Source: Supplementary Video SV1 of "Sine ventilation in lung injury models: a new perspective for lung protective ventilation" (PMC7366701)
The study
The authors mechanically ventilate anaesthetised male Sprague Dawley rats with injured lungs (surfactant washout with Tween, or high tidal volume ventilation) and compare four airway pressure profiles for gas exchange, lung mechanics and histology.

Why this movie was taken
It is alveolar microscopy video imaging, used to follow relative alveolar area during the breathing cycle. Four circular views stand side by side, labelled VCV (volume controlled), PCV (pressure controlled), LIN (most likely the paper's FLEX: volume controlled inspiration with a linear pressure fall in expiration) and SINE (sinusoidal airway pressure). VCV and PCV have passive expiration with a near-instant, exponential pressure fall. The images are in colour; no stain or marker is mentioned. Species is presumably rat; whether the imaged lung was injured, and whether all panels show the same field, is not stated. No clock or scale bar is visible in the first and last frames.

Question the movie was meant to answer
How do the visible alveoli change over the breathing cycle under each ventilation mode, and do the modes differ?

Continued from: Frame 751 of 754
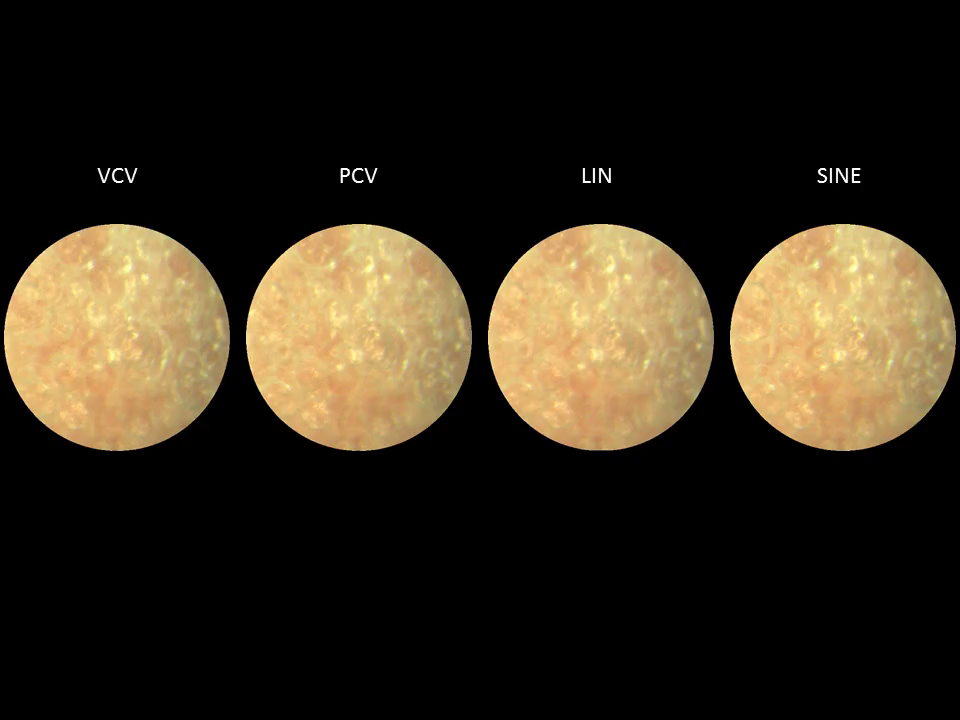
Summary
Subpleural alveoli are air pockets separated by thin, capillary-filled septa. Rising airway pressure stretches or unfolds these septa; elastic fibres and surface tension pull the airspaces smaller as pressure falls, with surfactant normally limiting collapse. The movie shows about sixteen breaths of 47 frames, but they retrace each other in position, pauses and timing so exactly that it almost certainly replays one recorded breath per mode. The repeats are therefore not independent evidence and cannot show stability or drift over time. Within the breath, landmarks spread by about 10% one way and 7% the other, so the same tissue covers 17-19% more area at full inflation in every mode. What looks like sliding is largely part of this expansion, whose centre lies outside the view. The ring-like alveolus and large curved wall stay traceable at rest, and I see no clear recruitment or collapse.

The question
The movie answers this partly. All modes reach a similar peak expansion and the same resting pattern, but the time course differs. In the first breath SINE and PCV reach nine tenths of full expansion abruptly (frames 10-11), LIN and VCV more gradually (frames 14 and 17), as expected for stepped pressure in PCV and steady inflow in the volume-controlled modes. PCV then holds its plateau. VCV empties fastest once released (one sixth of its expansion left at frame 75), followed by PCV; SINE starts easing back earlier and finishes slightly later. LIN starts to empty soonest after its peak, but falls almost linearly and settles last (frame 44). Averaged over the breath, LIN tissue stays most expanded (about 9% above resting area), then SINE (8%), PCV (7%) and VCV (6%). In pigs, flow-controlled expiration likewise empties the lung linearly and raises mean airway pressure [PMC6162883]. With no pressure trace, one field and one breath per mode, a general effect or reduced injury cannot be established. Focus, tilt and magnification could account for part of the area change, although a related rat set-up kept the lung surface continuously in focus [PMC3061808].

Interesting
The ring-like alveolus barely enlarges, and its gap to the curved wall hardly widens, while the space between the central cluster and that wall grows by about 9-12% in PCV, LIN and SINE. Neighbouring airspaces may expand unequally, perhaps because their septa differ in stiffness; uniform magnification would have enlarged the ring too. Confidence is low to moderate, since the ring lies near the edge of the view, where lens distortion could hide growth. Optical coherence tomography could measure each airspace in three dimensions.

LIN tissue shrinks almost in proportion to time (frames 17-44). If pressure falls linearly there, the tissue yields nearly linearly over this range, which argues against airspaces snapping shut at low pressure. Normal subpleural alveoli were reported to change little in size during a breath and to become unstable after surfactant loss [PMC2206429], so this field behaves more like open, elastic lung. Confidence is moderate for the shape and low for its meaning. Tracking landmarks with synchronised pressure, at several end-expiratory pressures and before and after surfactant washout, would test it.

SINE tissue lags VCV early, then goes from about a third to four fifths of its expansion within one frame (frame 197 against 245, or 385 against 387), while its return takes far longer. A smooth sinusoidal pressure alone would not obviously give so asymmetric a response. A pressure threshold with hysteresis, or an applied waveform that differed from its label, could. The rapid rise is well supported within this clip, but it rests on one breath and low frame rate. Faster imaging during slow pressure ramps, with pressure recorded, could separate these.

